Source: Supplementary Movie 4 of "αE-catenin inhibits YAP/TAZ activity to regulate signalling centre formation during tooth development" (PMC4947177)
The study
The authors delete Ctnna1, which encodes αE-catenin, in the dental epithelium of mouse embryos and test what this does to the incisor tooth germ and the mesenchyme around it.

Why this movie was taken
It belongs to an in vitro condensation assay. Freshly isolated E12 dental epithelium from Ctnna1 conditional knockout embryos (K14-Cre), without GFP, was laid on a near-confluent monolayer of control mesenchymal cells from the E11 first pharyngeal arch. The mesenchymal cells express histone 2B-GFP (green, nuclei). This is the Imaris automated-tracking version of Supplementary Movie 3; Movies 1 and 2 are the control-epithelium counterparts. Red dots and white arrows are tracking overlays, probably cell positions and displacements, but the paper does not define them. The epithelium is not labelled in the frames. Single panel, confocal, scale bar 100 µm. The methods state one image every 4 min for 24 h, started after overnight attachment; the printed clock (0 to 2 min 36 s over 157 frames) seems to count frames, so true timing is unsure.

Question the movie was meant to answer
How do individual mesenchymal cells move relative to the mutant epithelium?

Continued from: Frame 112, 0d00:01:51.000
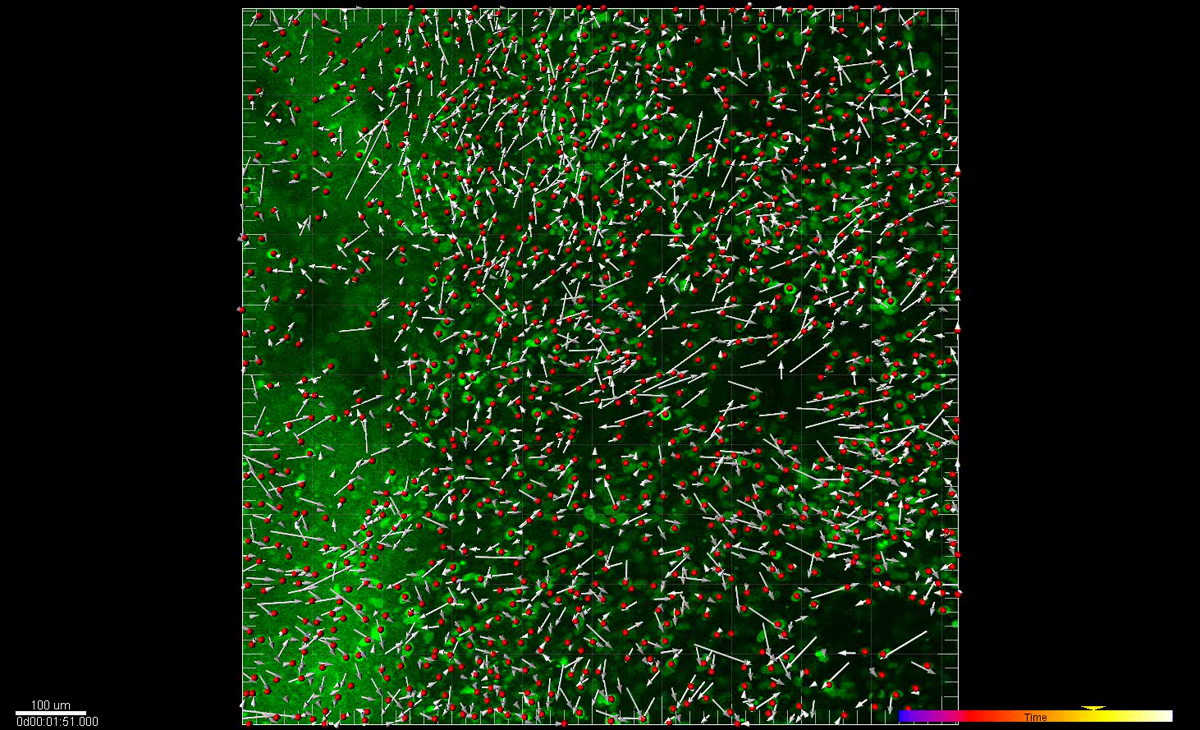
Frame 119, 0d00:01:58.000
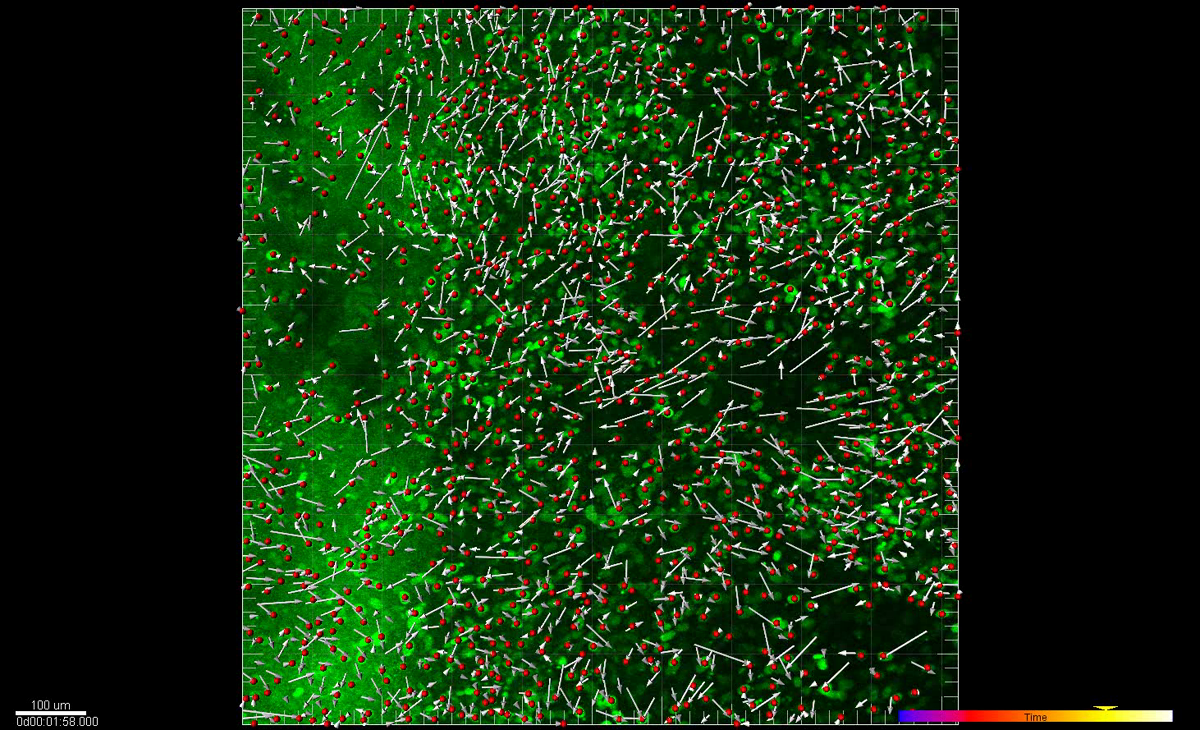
The mesenchymal cells stay dispersed, still shuffling without gathering. Over about 28 more minutes, if the 4 min interval holds, tracked nuclei shift by about 3 µm in mixed directions, the central sparse area stays thinly populated, and nuclei beneath the haze do not crowd at its inner edge. That would put filming near 8 h. In other neural-crest cultures, colliding cells often change direction and move apart (contact inhibition of locomotion; PMC5536867). Something similar could keep this layer spread, and could have contributed to its slow expansion, unless an epithelial attractant overrides it, but individual collisions cannot be followed here.

A few more nuclei are now detectable in the open corner than at the start, although very few tracked cells crawl in across its borders. Better focus, or arrival from outside the field, is likelier than migration out of the neighbouring crowded patch.

H2B-GFP nuclei brighten across much of the layer without an increase in overall density, and the haze creeps slightly further inward. Both happen together in the control culture, so neither reports recruitment.

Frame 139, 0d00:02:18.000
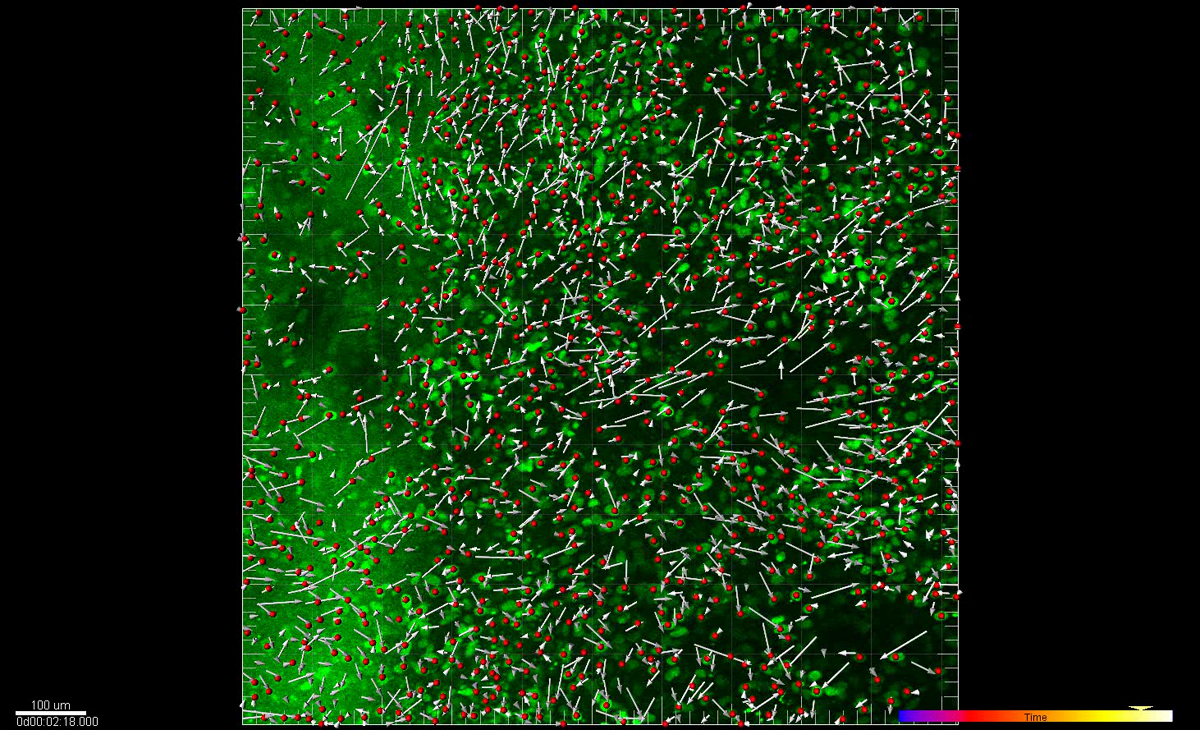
The mesenchymal cells remain motile yet spread out. Over about 80 more minutes, if the 4 min interval holds, tracked nuclei move about 5 µm in mixed directions, a few shift within the central sparse area without filling it, and the open corner stays thinly populated. Opposite sides of the layer separate by only 2–3 µm, about a quarter of the early rate, so the layer now looks close to a steady state, with cells leaving a patch roughly balanced by cells entering it, as weakly biased crawling would give. Division could also raise local density, but no patch thickens steadily, and H2B-GFP does not clearly resolve mitotic figures at this scale.

The hazy margin stops creeping inward, and its edge slightly recedes, as it does in the control culture. Tracked cells beneath it keep a similar spacing. H2B-GFP nuclei just beyond it brighten and fade in patches, probably through focus. By about 9 h no attraction is visible, although a response completed during overnight attachment would be missed.

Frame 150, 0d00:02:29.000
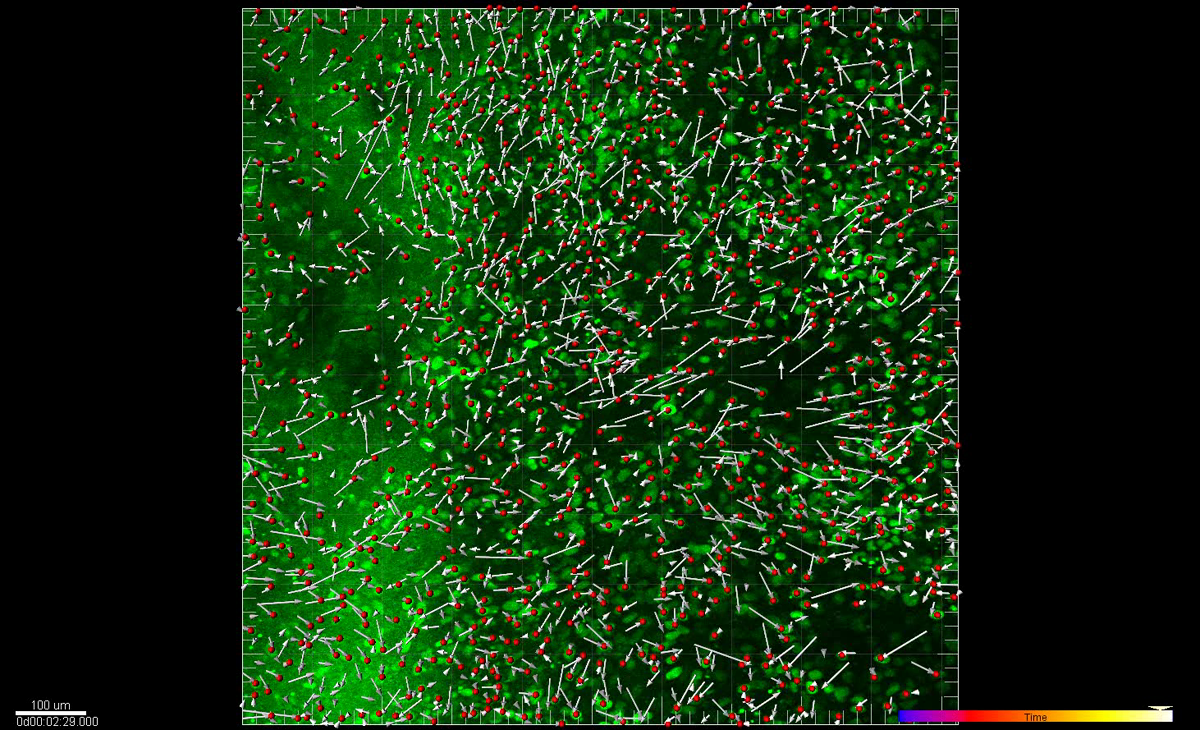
The mesenchymal cells keep their dispersed, slowly shuffling arrangement. Over about 44 more minutes, if the 4 min interval holds, tracked nuclei shift by about 4 µm, the central sparse area and open corner remain thinly populated, and the layer barely expands further. This pattern, now lasting to nearly 10 h, fits motile cells without a shared direction strong enough to concentrate them. It is what weak attraction by the mutant epithelium would predict, but balanced cues, or an explant outside the field, would look the same.

The haze resumes its inward creep, by roughly 35 µm in its lower half and less in the upper. The control culture's haze again moves inward by about the same amount, so the renewed creep is optical and not material drifting over this layer. Nuclei under its new edge mostly stay put, some losing contrast, and do not crowd there, so it gives no sign of mesenchymal recruitment.

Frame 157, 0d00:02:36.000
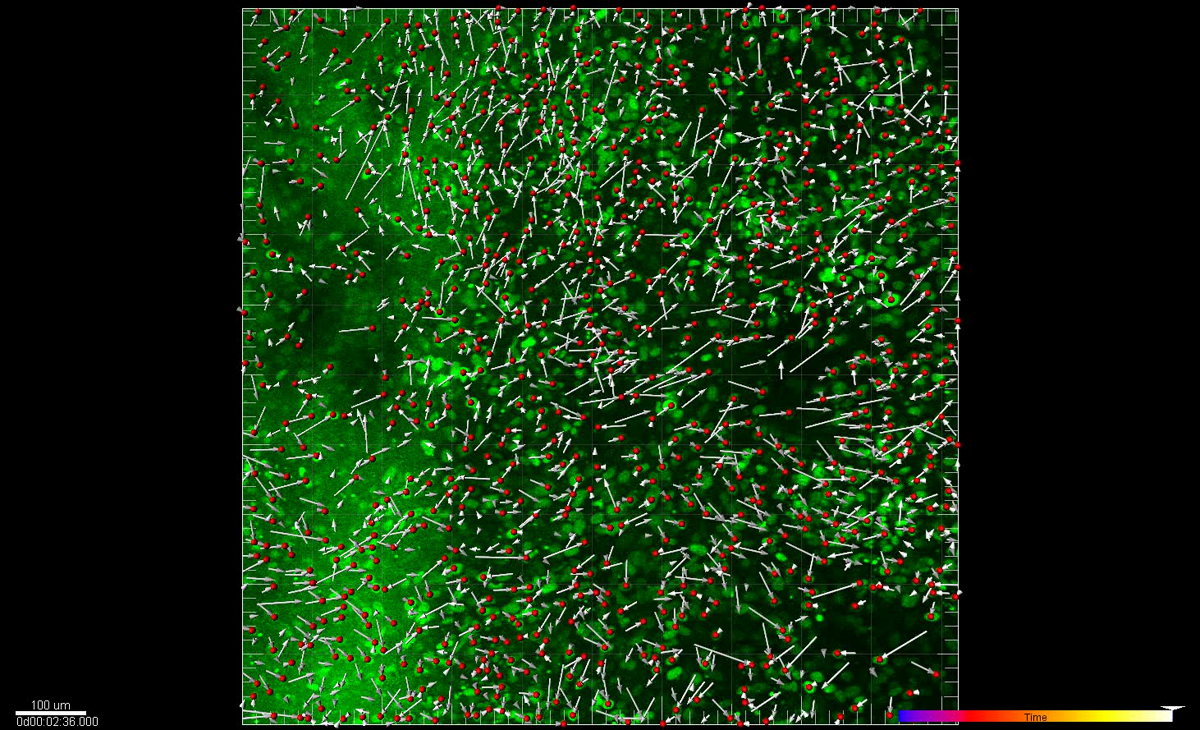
The mesenchymal cells end the movie still dispersed. Over this last short interval most tracked nuclei hardly move, the central sparse area and open corner stay thinly populated, and the haze no longer advances.

Many tracked positions now lie at or near the head of their arrows, which supports reading the arrows as whole-track displacement. On that reading the cells travelled outward in a fan: the large crowded patch one way, the opposite side of the layer the other way, and the cells between them across and past the central sparse area. Along its main axis the tracked layer lengthened by about 5%, mostly in the first half of filming, and density became slightly more even. Relaxation of crowding, neighbour guidance and open space could produce this without an epithelial repellent.

In the control culture the tracked field contracts slightly instead. Weak attraction by the αE-catenin-deficient epithelium is therefore plausible, but the control layer is also only about half as dense and neither explant edge is mapped. My hours and speeds also need caution: 157 frames at 4 min cover about 10.4 h, in which the cells crawl near 6 µm per hour, but if they span the stated 24 h the speed is less than half that.

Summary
Dental epithelium normally sends attractive and repulsive signals to neural-crest-derived mesenchyme, and in earlier work on molar germs the balance compacted that mesenchyme. Here H2B-GFP reports the positions of genetically normal mesenchymal cells cultured with epithelium lacking αE-catenin. From 0 s to 2 min 36 s on the printed clock the cells crawl by short steps and do not condense. Averaged over many cells, these steps spread the layer: from about 9 s the large crowded patch and the opposite side move apart, by about 10 µm between 25 s and 45 s but only 2–3 µm between 1 min 58 s and 2 min 18 s, while cells in the central sparse area stream one way across it. Density ends slightly more even, with no new aggregate. A haze along one margin advances by more than 100 µm, mostly after 1 min 31 s, but it moves in step with a similar haze in the control culture, as do the rises and falls in nuclear brightness; both are therefore optical. Real duration is about 10 h at 4 min per frame, or 24 h as stated.

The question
The movie answers this partly. The mesenchymal cells move, but they spread slowly instead of gathering: the tracked layer lengthens by about 5% along one axis, whereas in the control culture it contracts slightly. Speeds are similar, near 6 and 7 µm per hour at 4 min per frame, so loss of motility is not the main difference; direction is. Movement relative to the mutant epithelium cannot be measured, because its edge is not marked and it may lie outside the view. Weak attraction by the mutant epithelium is plausible but not shown; balanced cues, or a response completed during overnight attachment, would look similar. The control layer is also only about half as dense, and one culture of each kind cannot link the result to αE-catenin loss.

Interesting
First, neighbouring cells share headings over roughly 200 µm, and the headings fan outward. Crowding relaxation, contact inhibition of locomotion or weak repulsion could cause this. I am sure of the pattern, because opposite sides of the layer move in opposite directions, which stage drift cannot do, and unsure of the cause. Density-matched layers with mutant, control and no epithelium would test it.

Second, the spreading slows to about a quarter of its early rate. This could mean that crowding is relieved or a repellent decays. I am fairly sure of the slowing and have low confidence in either cause. Sema3f blockade, or a fresh explant added late, would separate them.

Third, the central sparse area persists although cells stream through it; nearly all those tracked there move the same way, and many of the longest tracks lie in or beside it. Cells entering one side probably balance those leaving the other. I am confident of the stream and less sure whether open space, substrate or an epithelial cue aligns it. Substrate staining and a membrane-labelled epithelium would decide.

